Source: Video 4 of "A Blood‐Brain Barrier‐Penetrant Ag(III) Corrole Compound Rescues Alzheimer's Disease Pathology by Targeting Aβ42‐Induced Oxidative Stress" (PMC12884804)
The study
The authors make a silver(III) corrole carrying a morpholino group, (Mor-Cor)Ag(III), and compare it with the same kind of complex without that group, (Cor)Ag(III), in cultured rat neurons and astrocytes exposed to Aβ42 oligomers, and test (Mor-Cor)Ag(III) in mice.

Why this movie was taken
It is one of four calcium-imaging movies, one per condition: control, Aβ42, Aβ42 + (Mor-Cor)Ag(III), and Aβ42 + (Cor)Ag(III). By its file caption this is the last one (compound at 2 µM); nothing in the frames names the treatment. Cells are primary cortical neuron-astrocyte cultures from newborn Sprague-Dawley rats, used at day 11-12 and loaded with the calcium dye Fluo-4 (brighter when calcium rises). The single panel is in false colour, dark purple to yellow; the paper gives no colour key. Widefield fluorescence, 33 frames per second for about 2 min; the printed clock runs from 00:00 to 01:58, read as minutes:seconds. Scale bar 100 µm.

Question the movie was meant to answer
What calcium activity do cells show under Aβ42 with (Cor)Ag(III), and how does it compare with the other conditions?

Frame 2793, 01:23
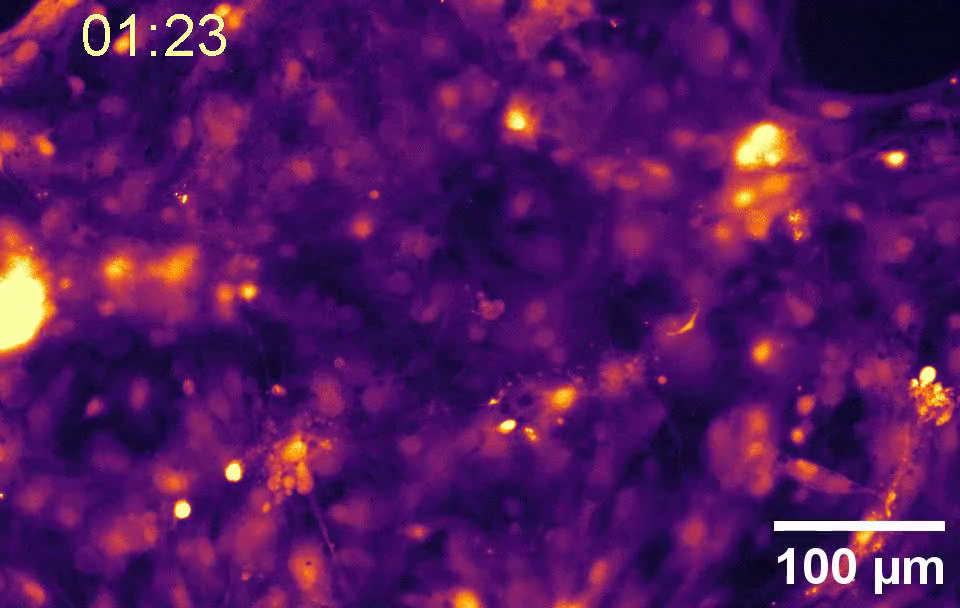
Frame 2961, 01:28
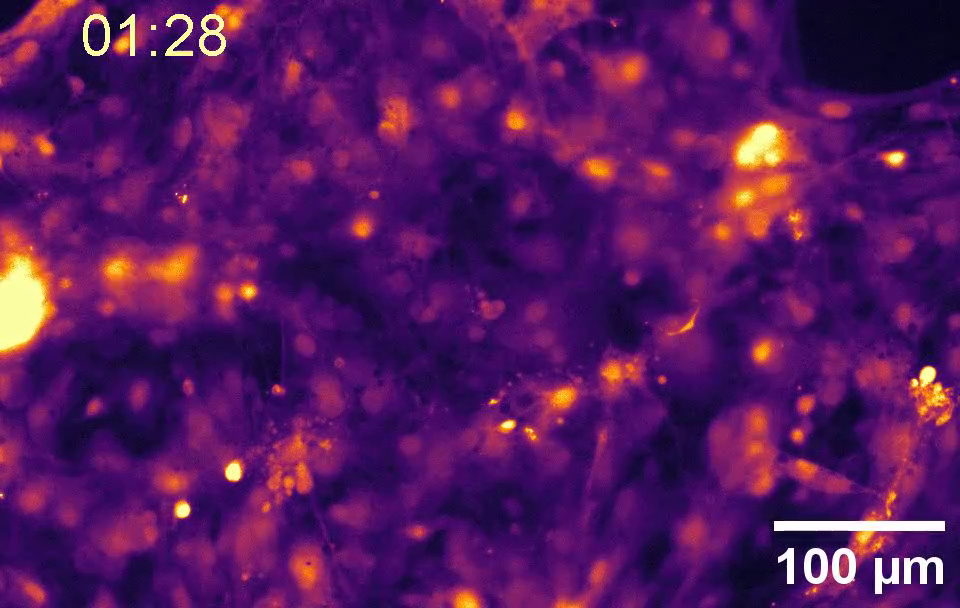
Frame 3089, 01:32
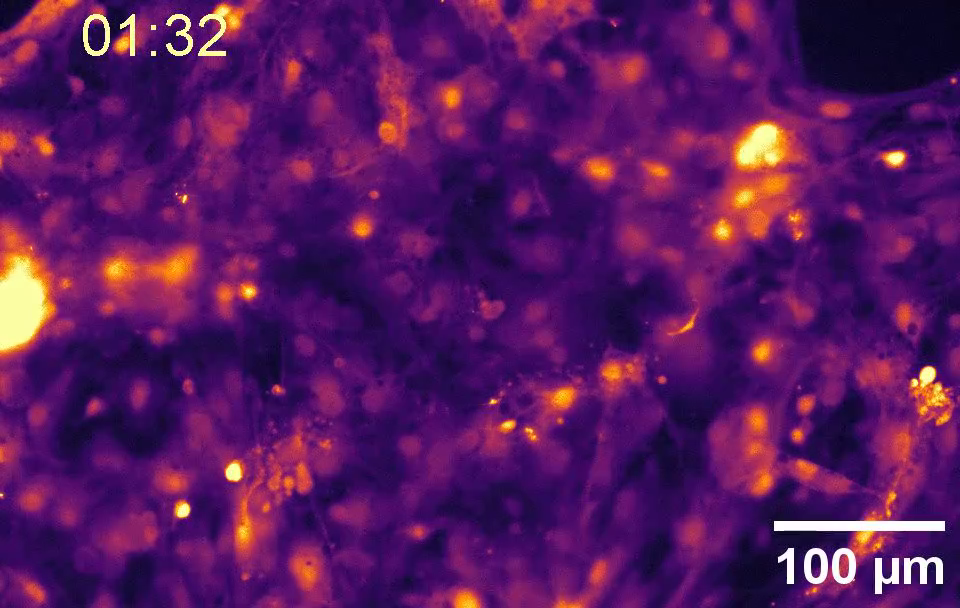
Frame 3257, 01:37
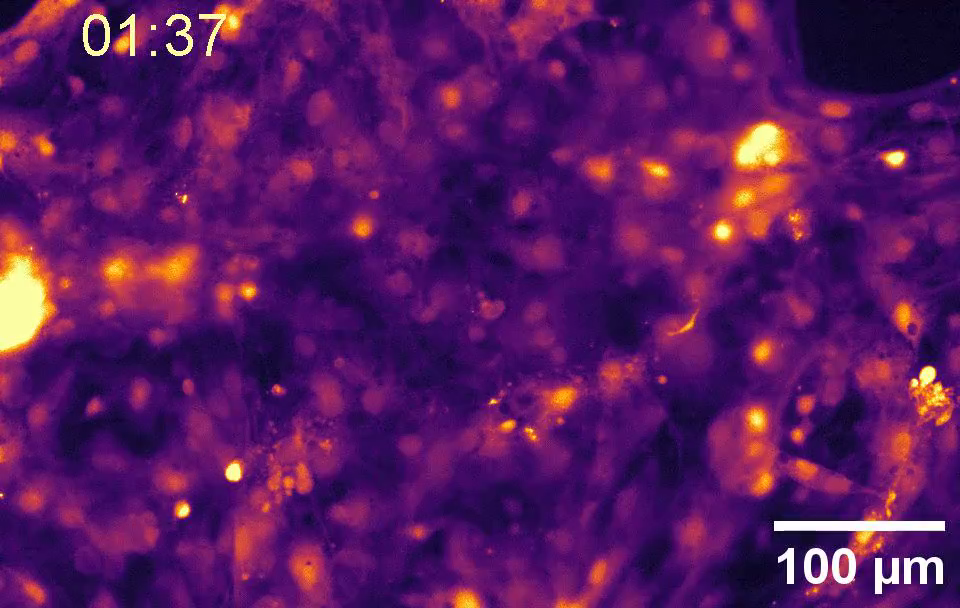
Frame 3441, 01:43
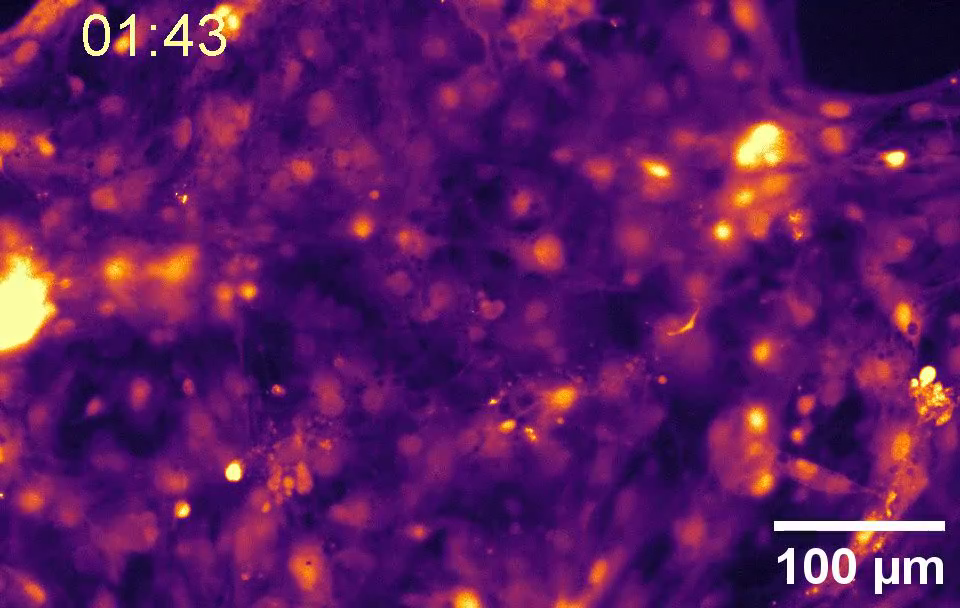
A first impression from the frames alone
A loose volley of onsets near 83-92 s that resembles the cells active in the first 0-17 s. The notes call activity asynchronous, yet many separate cells begin within about nine seconds, hundreds of micrometres apart. Several were also active at the start: upper-left round soma (about 8 and 90 s), compact cell (about 4 and 88 s), hazy top cell (about 16 and 89 s), elongated lower-left cell (0 and 92 s), and a small cell below the hazy central-right disc (visible near 10-13 s and again near 91-98 s). Recurrence offsets of about 73-92 s suggest a slow, weakly synchronised population rhythm that a one-second synchrony count cannot detect. Inference: slow shared neuronal drive, transmitter tone or similar store-refilling times. Other cells do not fit (central cell about 60 s, one lower-left soma about 105 s).

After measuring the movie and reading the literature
Activity pauses, then returns across the culture
In one two-minute calcium movie of rat brain cells given Aβ42 and (Cor)Ag(III), many cells light up in the first 20 seconds, far fewer for the next minute, then many again from about 83 seconds until the end, with only weak signs that the same cells come back.

The question was whether scattered cells in the Aβ42 + (Cor)Ag(III) movie fire as a loose volley at 83-92 s that repeats the first 17 s. The tests that would settle cause or rhythm, namely longer recordings, TTX, a glial marker and replicate fields, cannot be run on these files.

The change in activity is real in this one field. Seven of 157 cell sites had onsets at 74-83 s and 26 at 83-92 s, and the step holds at four thresholds. The rate runs at 3.0 onsets per second until 20 s, 1.03 until 85 s and 3.44 afterwards. All four quadrants show the dip, and added test transients are found about equally well at all times, so lost sensitivity is not the cause. Drift, focus and repeated frames do not explain it. A second detector shows the same U shape, but a smaller step and none among its few large events.

The word volley misleads: activity stays high to the end.

The resemblance to the opening is weak. Four of the five named cells fire both times. Across the field, however, 7 of 26 cells active at 83-92 s were active in 0-17 s, against 8.6 expected. Early sites returned after 82 s in 47 of 71 cases, other sites fired then in 47 of 86 (p 0.096). Onset maps match at an 84 s offset but match better at 104 s. Same-cell gaps of 80-90 s are in excess, though not clearly after correction, and firing order is not preserved.

The best reading is that the chance of slow transients drifts down and up over about a minute, with at most mild memory of which cells fired. That cells stay silent for long after firing is possible, but depends on threshold and on how sites were chosen. Glial involvement, shared drive, transmitter tone and store refilling are all untested, and one pause in 118 s cannot show a rhythm.

None of the three companion movies shows this course; with one field each, nothing follows about treatment. The paper counts peaks in chosen neuronal regions; its one (Cor)Ag(III) trace has a similar silence, without comment, and its supplement adds only captions on calcium. Loose co-activity on 10-100 s scales is already described for rat cortical astrocytes in vivo (PMC387267), and recurring membership in striatal slices (PMC3893197). What is left as new is one more example, in one culture field.

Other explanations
1. A rhythm of about 80-90 s with preserved membership. For: interval excess, map r 0.11 at 84 s, window-order p 0.04 uncorrected. Against: 7 of 26 vs 8.6 expected, order not preserved, 104 s offset scores higher and other offsets reach p 0.04 too, less than two cycles. About 12%.
2. Per-cell quiet time of 70 s or more setting the return. For: 40 of 71 early sites were silent at 30-80 s and fired after 82 s. Against: threshold-dependent, selection bias, some early refiring. About 10%.
3. Outside disturbance (buffer exchange, temperature, light). The other movies also drift slowly in brightness. Cannot be tested from the file; no perturbation is described in the methods. About 13%.
4. Lamp, focus or display artefact for the rate change. Against: injection test, local shapes, no drift, additive background. About 3%. Out-of-focus glow probably explains part of the background change (inference).
5. A spreading glial wave. Against: no distance-time relation; near-neighbour effect only at 30-60 µm (p 0.044). About 2%.

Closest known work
Nearest: PMC387267 (opened). Fluo-4 in rat cortical astrocytes in vivo; cross-correlograms with wide central peaks at the 10-100 s scale, no wave spread. Same: loose slow co-activity. Differs: in vivo, anaesthetised, no Aβ or corrole. Left as new: only this one culture field under Aβ42 + (Cor)Ag(III), with one pause of about 60 s.
PMC3893197 (opened): slow transients in striatal putative neurons and astrocytes, with above-chance synchronous peaks joined repeatedly by a subset of cells and reduced by TTX. Same: slow co-activation. Differs: slices; recurring membership is shown there and not here.
PMC5660104 (opened): mouse astrocyte cultures recorded electrically, waxing and waning quasi-periodic bursts; cites events about once a minute lasting 10-20 s (cited works not opened). Differs: no cell resolution, longer modulations.
PMC5519671 (opened): recurrent synchronised astrocyte activity in vivo at about 1 Hz; different time scale.
PMC5501536 (not opened, abstract start only): Aβ oligomers and astrocyte calcium hyperactivity.

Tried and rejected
Against the finding: uniform shuffle of step-detector onsets, 83-92 s not exceptional (19 vs 16.3) and large events show no step; cell overlap at chance; order not preserved; first similarity matrix with no clear 80-90 s band.
For it, and weakened: plain permutation p<0.001 for 80-90 s intervals fell to 0.003-0.026 uncorrected across thresholds with merged sites and a minimum gap; the spatial-roll map test found r 0.31, shared with 101-110 s; window-order tests gave p 0.05, 0.04 and 0.04 for three offsets, so they do not single out 80-90 s.
Against my own first draft: a long quiet time per cell was claimed too strongly; a check shows it depends on threshold and site selection.
Positive controls: the same detectors find the Video 2 bursts (Fano 27-39) and injected transients. A check failed (syntax error). Limits: grey levels recovered with an assumed inferno-like map, every 7th frame, saturation, ends of the movie less certain.

